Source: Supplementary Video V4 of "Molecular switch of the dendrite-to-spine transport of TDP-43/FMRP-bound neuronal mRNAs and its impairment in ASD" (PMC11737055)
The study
The authors use cultured mouse primary hippocampal neurons to study how messenger RNAs and the RNA-binding proteins TDP-43 and FMRP behave in dendrites and spines when group 1 metabotropic glutamate receptors are activated with the agonist DHPG.

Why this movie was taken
It follows one dendritic region of a living neuron, 14 days in culture, transfected with RFP-TDP-43 (red) and GFP-FMRP (green) and loaded with a Cy5 beacon that binds endogenous Rac1 mRNA (shown white). Overlapping labels give mixed colours, such as yellow for red plus green. The condition is probably brief DHPG treatment (about 1 min), but the file caption does not say, and another treatment cannot be excluded. Spinning-disc confocal time-lapse, single panel. White outlines mark the dendrite and spine borders, drawn from transmitted-light (DIC) images. The printed clock runs from 0:00 to 2:39 (min:s), about 3 s per distinct image. Scale bar 3 µm.

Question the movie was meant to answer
How do granules carrying the three labels move within the outlined region, and does their colour composition change over time?

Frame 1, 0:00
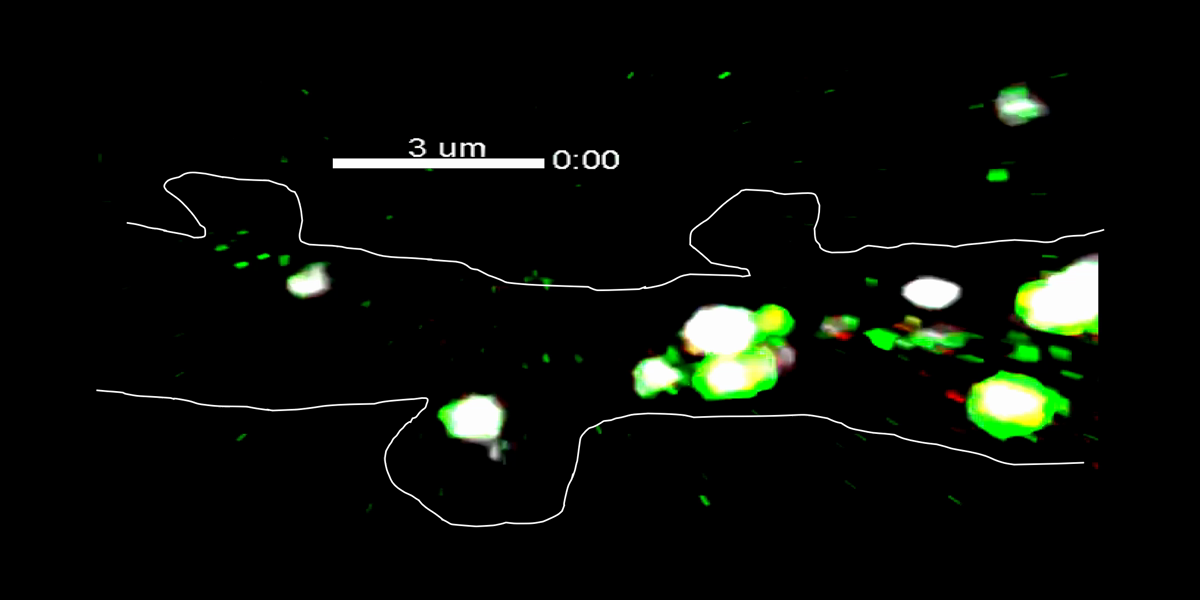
This stretch of dendrite stores and carries messenger RNA in granules, where RNA-binding proteins package transcripts and, as known from other work, restrain their translation until synapses call for protein. Rac1 mRNA encodes a small GTPase that remodels spine actin, so where its granules sit could determine which spines can make Rac1 locally. FMRP and TDP-43 can both bind such transcripts. DHPG, the probable treatment, activates group 1 mGluRs, which elsewhere mobilise granules and relieve FMRP-dependent repression; the movie tests whether granules move, merge or exchange components.

At the start, the dendrite holds mixed populations. Several large granules carry all three labels, with Rac1 beacon signal at the core, a zone where TDP-43 and FMRP overlap, and an FMRP-rich edge. That layering may partly reflect saturated signal, and bodies around a micrometre wide are probably clusters or enlarged by overexpression. One compact shaft body shows beacon signal without a visible protein rim, while small FMRP-only and rarer TDP-43-only particles lie nearby, so the components are not obligate partners. Most cargo sits in the shaft, with a cluster near one spine base. One spine already holds a Rac1- and FMRP-containing granule near its mouth; the other two outlined heads look empty. A single frame cannot show which granules are mobile.

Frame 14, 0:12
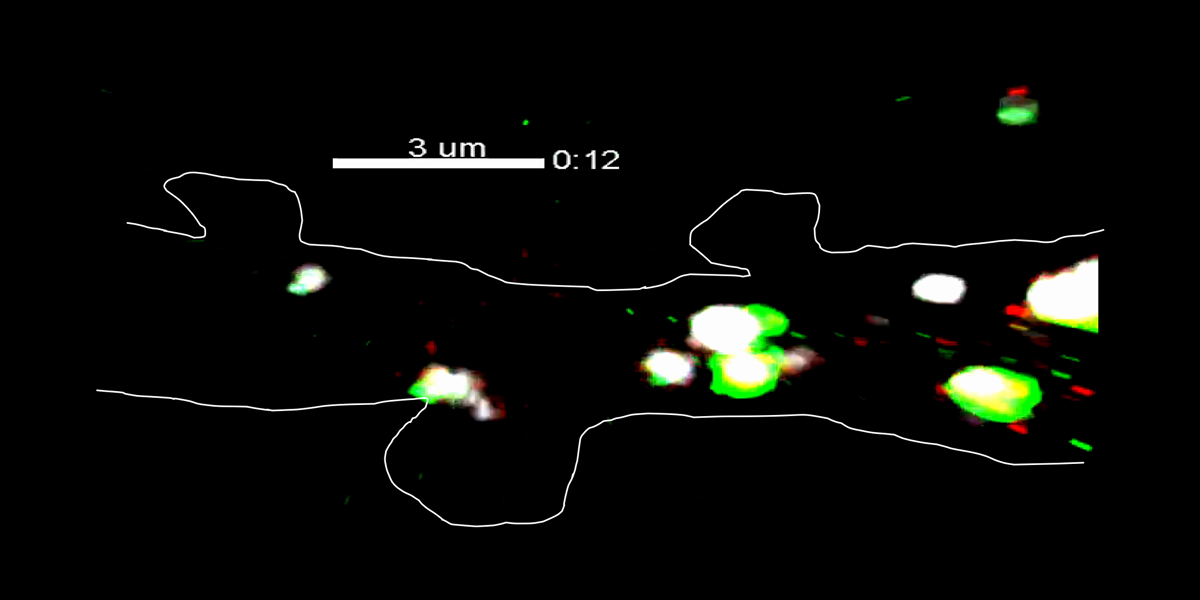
The dendrite is repositioning its mRNA cargo unevenly. The Rac1- and FMRP-containing granule at the spine mouth backs out to the shaft side of the neck, covering roughly 0.6 µm, mostly between 0:03 and 0:06, then lingers there with a smaller beacon-positive tail still pointing into the spine. FMRP lies mainly in that tail at 0:06, so the parts of the granule do not move as one. The beacon-only body and the granule beneath the left spine barely move, so this is not field drift. A short step followed by a pause fits a brief motor pull or release from a tether, though constrained diffusion could also do it.

FMRP-only signal across the field falls by about half in these 12 s, while Rac1 signal falls only about a tenth and TDP-43-only specks increase. Fading of the GFP tag is the simplest cause; FMRP release or dispersal of small particles is possible, and fading would unmask TDP-43. The big cropped body likewise loses most of its FMRP rim by 0:09, and in the large granule below it the Rac1 core becomes off-centre. The central cluster stays together without fusing.

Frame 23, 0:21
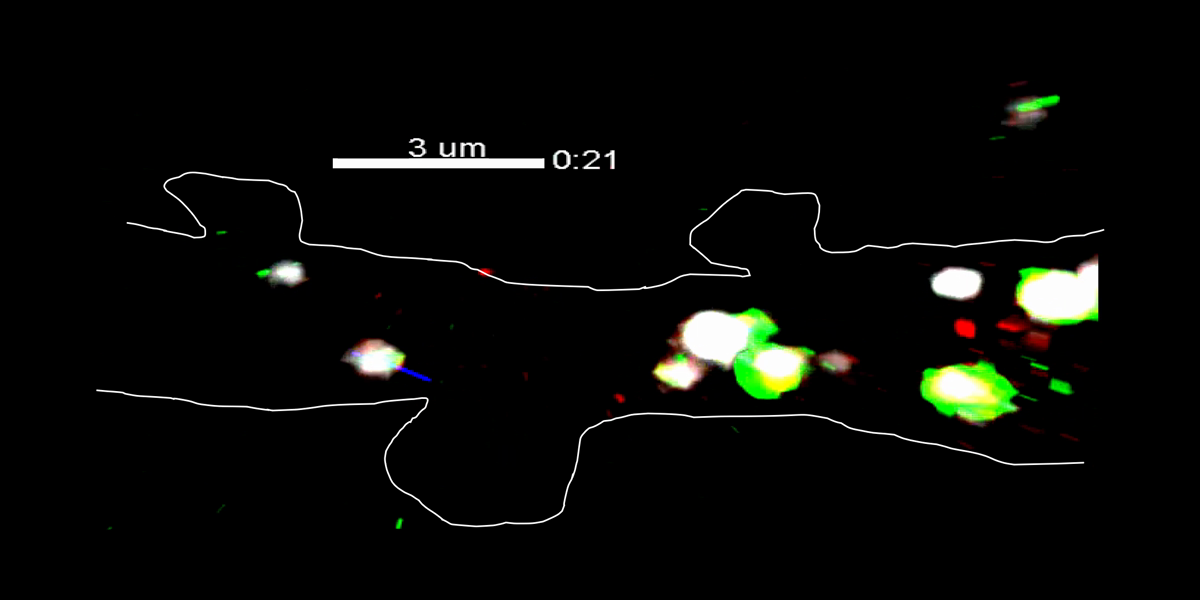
The granule that had backed out of the lower spine now leaves its entrance and travels along the shaft, carrying Rac1 mRNA with both proteins. It covers about 1.1 µm, most of it between 0:15 and 0:18 (roughly 0.25-0.3 µm/s), then slows. A second step in the same general direction makes pulling by a microtubule motor more likely than constrained diffusion, though it does not prove it. (The line through it is probably the authors' track.)

The beacon-positive tail stays at the spine mouth, stands alone by 0:18 and is gone by 0:21. The granule may have shed a small piece, or a separate particle may have parted from it and then dispersed or left focus.

Elsewhere, granules shift only about 0.1-0.4 µm in differing directions, and the central cluster's members jostle without fusing. The cropped body shows an FMRP rim again, so its earlier apparent loss was probably positional or focal, not lasting exchange.

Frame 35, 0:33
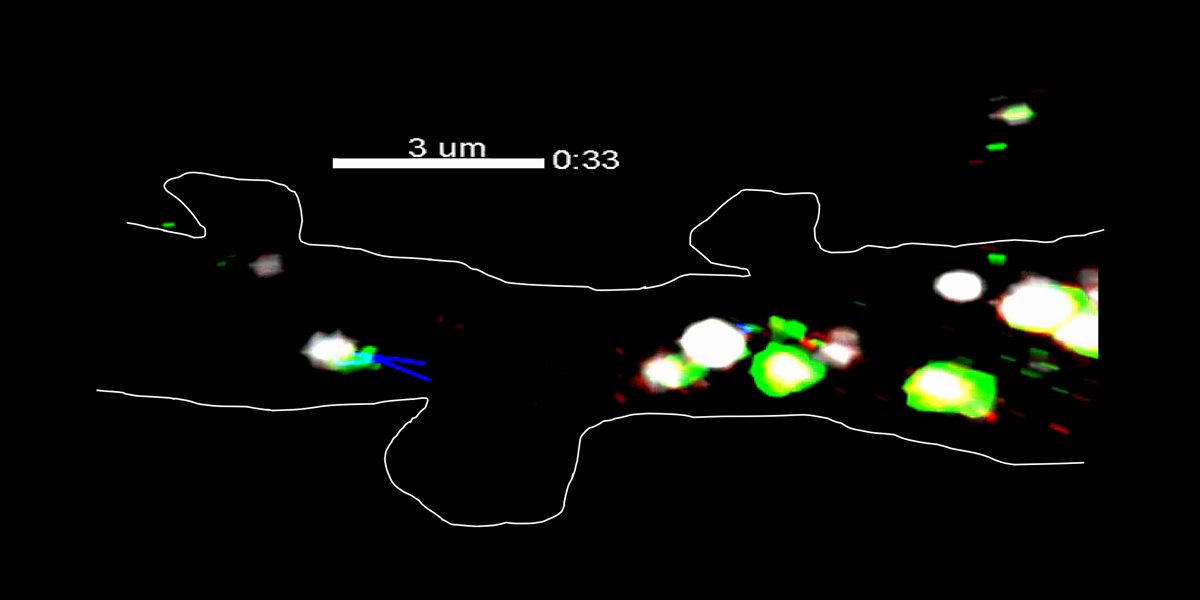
The Rac1 granule that left the lower spine is being hauled back and forth. By 0:24 it reverses about 0.7 µm, returning to the edge of the spine's entrance without entering, then turns and moves away for three successive intervals, covering about 1.3 µm at roughly 0.15 µm/s. This sustained run strengthens the case for motor transport. The reversals fit opposing motors, or one motor switching between the mixed-polarity microtubules known in dendrites; brief patrol of a spine entrance is a guess. FMRP trails the beacon-positive core from 0:27, but sequential channel recording of a moving granule could produce part of that offset.

In the central cluster, the Rac1-rich body and its FMRP-rich neighbour appear joined at 0:27 yet are clearly apart by 0:33, so contact here does not mean fusion. The small granule beneath the left spine fades as it shifts about 0.3 µm, through focus loss or partial dispersal. No granule visibly enters a spine head.

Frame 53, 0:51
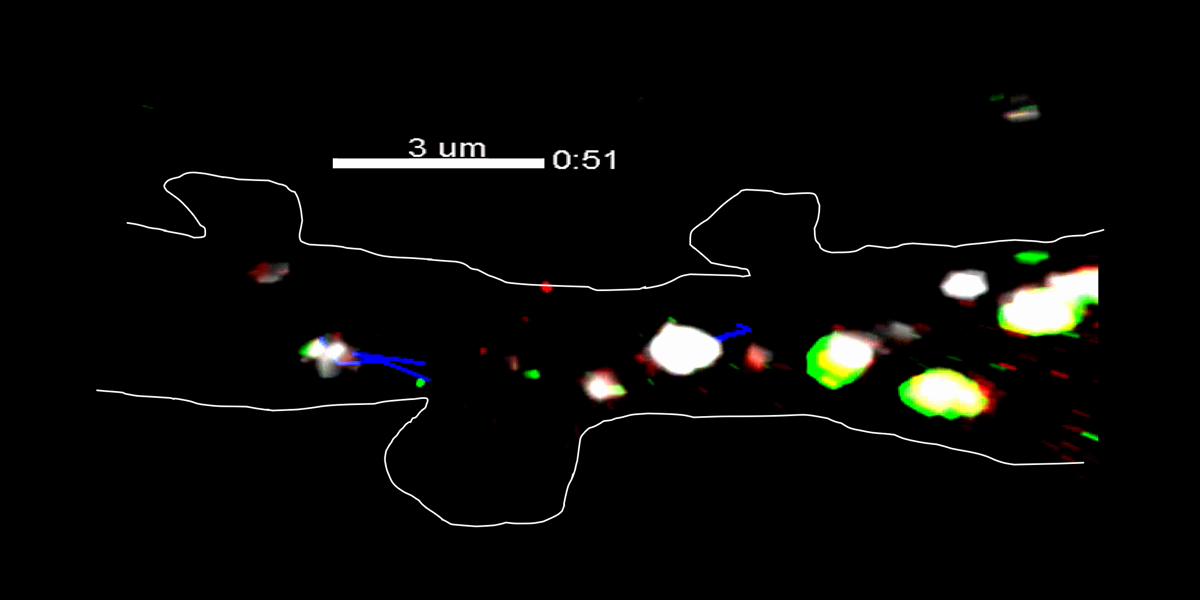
The central group of RNA granules is breaking up, so its members were neighbours rather than one fused body. The small granule carrying Rac1 mRNA with both proteins detaches from the large Rac1-rich body by 0:39. If it is the same particle throughout, it jumps about 1.1 µm to the lower spine's entrance by 0:42, pauses, then returns about as far by 0:48. Fast, paired steps of nearly 0.4 µm/s fit bidirectional motor transport. The FMRP-rich neighbour drifts about 0.8 µm the other way and the large body only 0.4 µm, so their separation roughly doubles.

As its neighbour leaves, the large body is left with almost no visible FMRP rim: an FMRP patch touching it around 0:36 shrinks away by 0:48, and hardly any remains at 0:51. Much of its earlier rim probably belonged to the neighbour, and GFP fading may remove the rest.

The granule that left the lower spine has stalled. Its FMRP still changes sides, so motion during sequential recording cannot explain all the offset; tumbling or loosely attached FMRP is plausible. The faint granule beneath the left spine persists, and no granule clearly enters a spine head.

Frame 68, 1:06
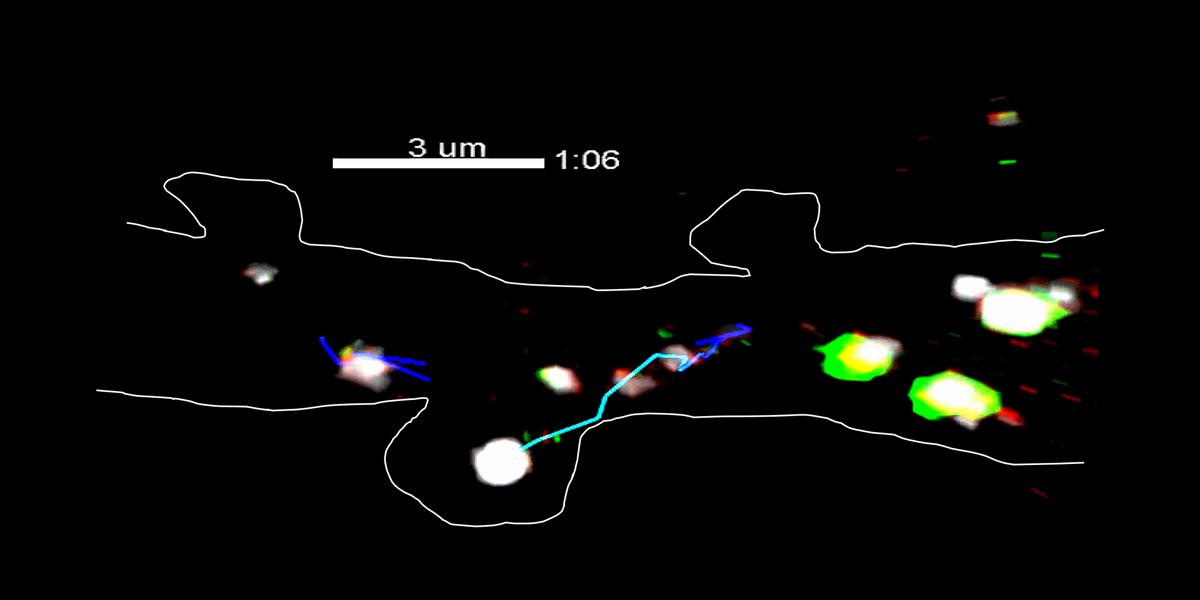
The dendrite delivers a large Rac1 mRNA granule into a spine. The big Rac1-rich body of the central group barely moves until 0:54, then runs about 1 µm by 0:57, slows at the mouth of the lower spine, and enters its head by 1:06 at 0.25-0.3 µm/s. The stepwise, directed path of about 3 µm points to motor transport; handoff from shaft microtubules to actin and myosin at the spine is a guess. Delivery could let this spine make Rac1 locally, but translation is not reported here.

The body showed almost no FMRP rim just before it left. An FMRP patch appears on its trailing side at 0:54, stays near the starting point at 0:57, and small FMRP specks lie behind the granule at 1:03-1:06. The granule may be shedding FMRP, but a passing particle that touched it and stayed behind fits equally well. Sequential recording would also make FMRP appear to lag, and saturated beacon signal may hide protein still inside.

In passing, the body overlaps the small three-component granule, which stays in the shaft: contact again without fusion. The granule that left this spine earlier drifts about 0.6 µm back toward it.

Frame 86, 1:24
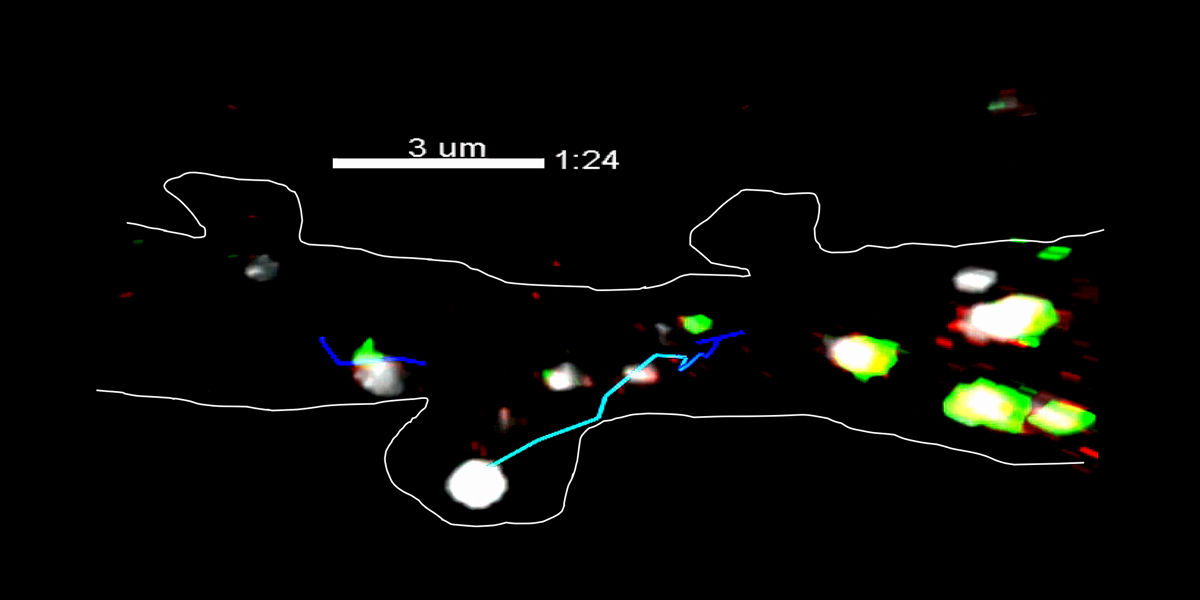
The lower spine now retains the Rac1 mRNA granule it received. The granule moves about 0.25 µm deeper by 1:09, then creeps only another 0.2 µm or so by 1:24. This abrupt slowing after fast transport fits anchoring or confinement in the spine's actin network, though no actin is labelled. Inside the head it shows neither an FMRP nor a TDP-43 rim, so the missing FMRP does not mark a selective loss; saturated beacon signal could mask both proteins.

A smaller particle with Rac1 and TDP-43 signal appears at the spine mouth. If it is one of those previously beside the route, it jumped about 1.3 µm by 1:12. It then drifts roughly 0.5 µm sideways across the mouth without going deeper, so it reaches the entrance but is not delivered to the head.

In the shaft, the Rac1 core of the large middle granule moves from one side of its FMRP shell to the other, suggesting tumbling or a deformable assembly. A small FMRP-rich particle appears near the shaft's centre from 1:12. The granule that left the spine stays put, with FMRP bulging from one side by 1:24. At the cropped end, a three-component granule arrives by 1:21 and abuts a larger one without visibly fusing.

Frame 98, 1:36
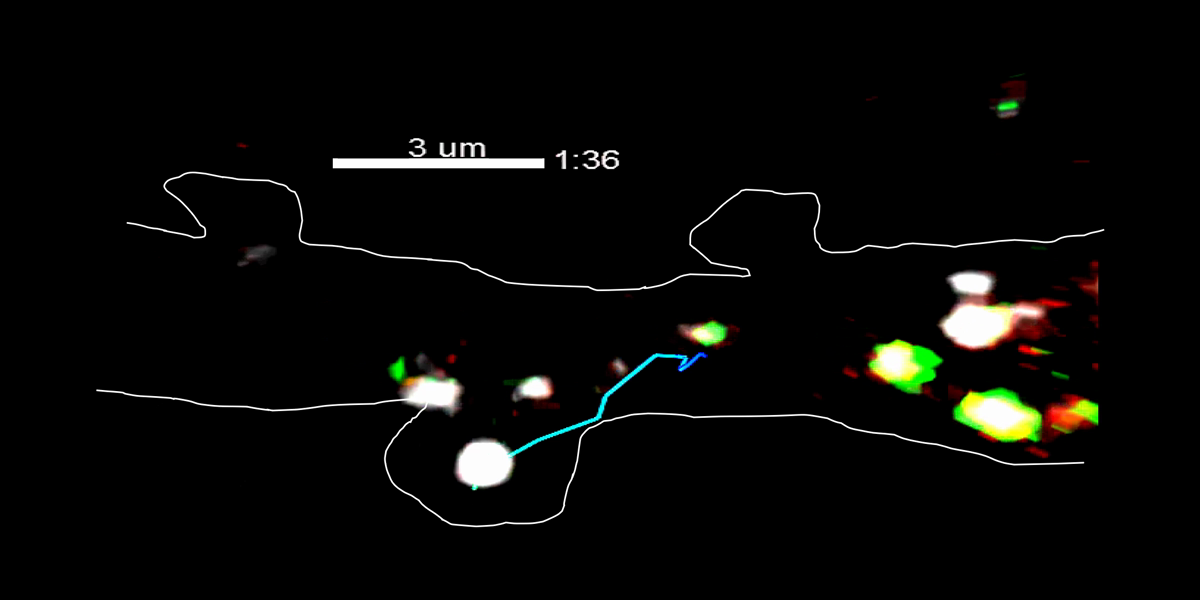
The lower spine keeps its Rac1 mRNA granule, but the hold is loose. The granule jitters in place until 1:33, then slips about 0.25-0.3 µm toward the mouth by 1:36, which suggests confinement more than rigid anchoring. The small particle at the mouth is gone by 1:27 without having entered the head.

The granule that left this spine returns about 0.8 µm to the entrance in small steps without entering the head. Its FMRP lies on the trailing side at 1:30-1:33 and is a separate speck at 1:36. Visible FMRP on this granule has come and gone from frame to frame before, so this looks like fluctuation of a weak or loosely attached signal more than a definite loss, and lag between channels could contribute.

Nearer the shaft's centre, a small Rac1-bearing particle stays against the FMRP-rich granule from 1:27 onward, so docking is possible. The large middle granule moves about 0.8 µm away from the spine after 1:27, so transport has no common direction. The abutting pair at the cropped end separates by 1:30 without fusing.

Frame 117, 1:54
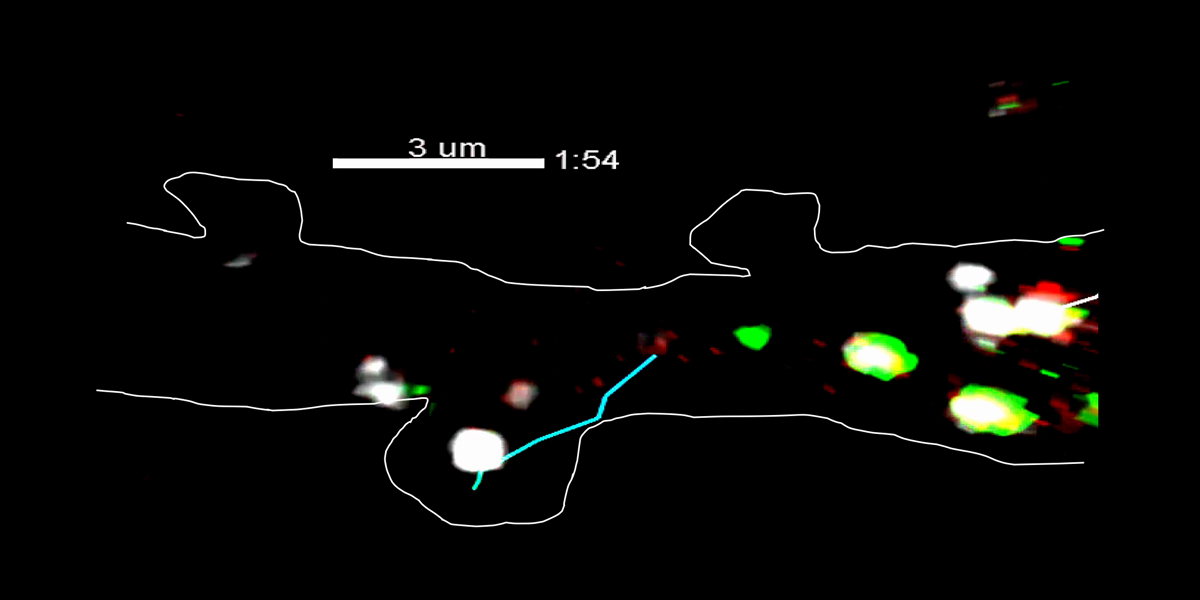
The dendrite is separating some FMRP from Rac1 mRNA while it brings in new cargo. The FMRP-rich granule near the shaft's centre moves about 0.6 µm away from the lower spine. It keeps some Rac1 and TDP-43 signal until 1:39, trails it at 1:42 and looks FMRP-only from 1:48, with a faint Rac1-bearing particle left behind. My suggestion of stable docking was wrong, and because the separation persists and grows, channel lag is a poor explanation. Remodelling or a brief association both fit, and neither shows that translation began.

At the cropped end, a Rac1- and TDP-43-rich granule enters by 1:42, reaches the upper large granule by 1:48, hovers, and overlaps it by 1:54. Earlier contacts came apart, so fusion cannot be inferred.

The lower spine retains its Rac1 granule, which creeps only about 0.2 µm, consistent with confinement. The granule at the spine's entrance withdraws along the shaft, mostly after 1:51, appearing as two beacon-positive lobes with a separate FMRP speck behind.

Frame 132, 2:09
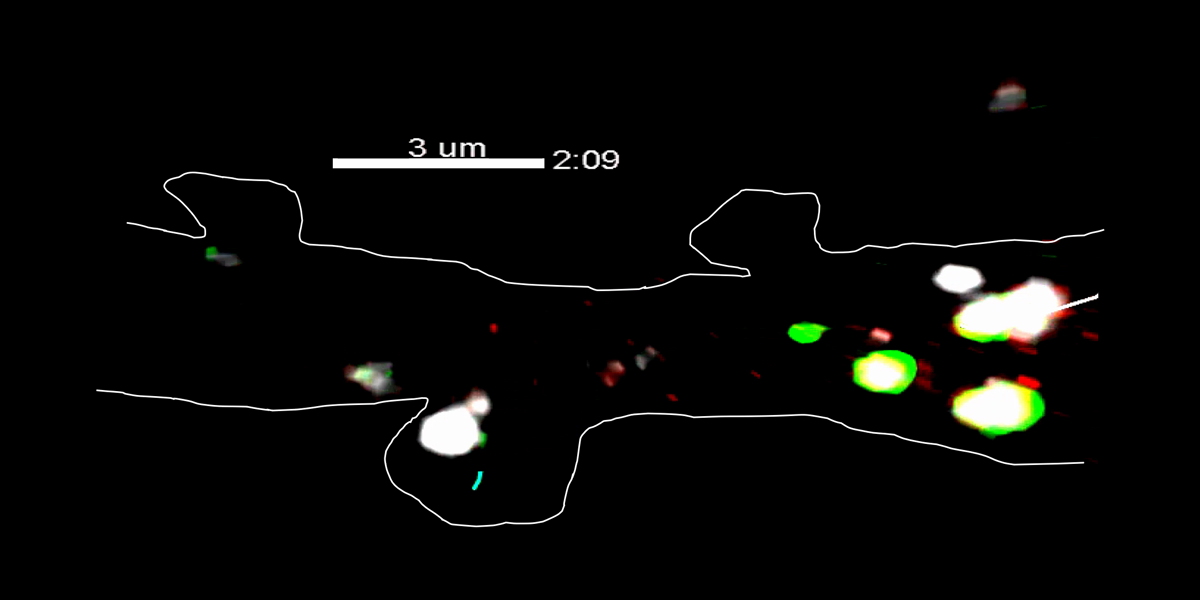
The lower spine is loosening its grip on the Rac1 mRNA granule. The granule barely moves until 2:00, edges toward the mouth, then shifts about 0.45 µm toward one side of the neck between 2:06 and 2:09. It is still inside, but residence now looks provisional; release of a weak tether or a motor pull could explain the late step. A small Rac1- and TDP-43-bearing particle jumps about 0.7 µm to the mouth by 2:00, hovers there, and touches the granule by 2:09, with an FMRP speck on the granule's edge. This is contact, not yet uptake.

The two lobes of the granule outside this spine draw together by 1:57 into a dimmer body. FMRP shows in it at 2:00 and 2:06 and hardly at 1:57 or 2:03, so its signal flickers near the detection limit and reports neither lasting loss nor recovery.

Deeper in the shaft, the lower large granule's Rac1 core enlarges by about half at 2:06-2:09, probably because another Rac1-bearing particle lies over it. At the cropped end, the incoming granule and its partner look like one body at 1:57 but show two lobes again by 2:09, which argues against complete fusion. The FMRP-only granule drifts another 0.75 µm or so away from the lower spine.

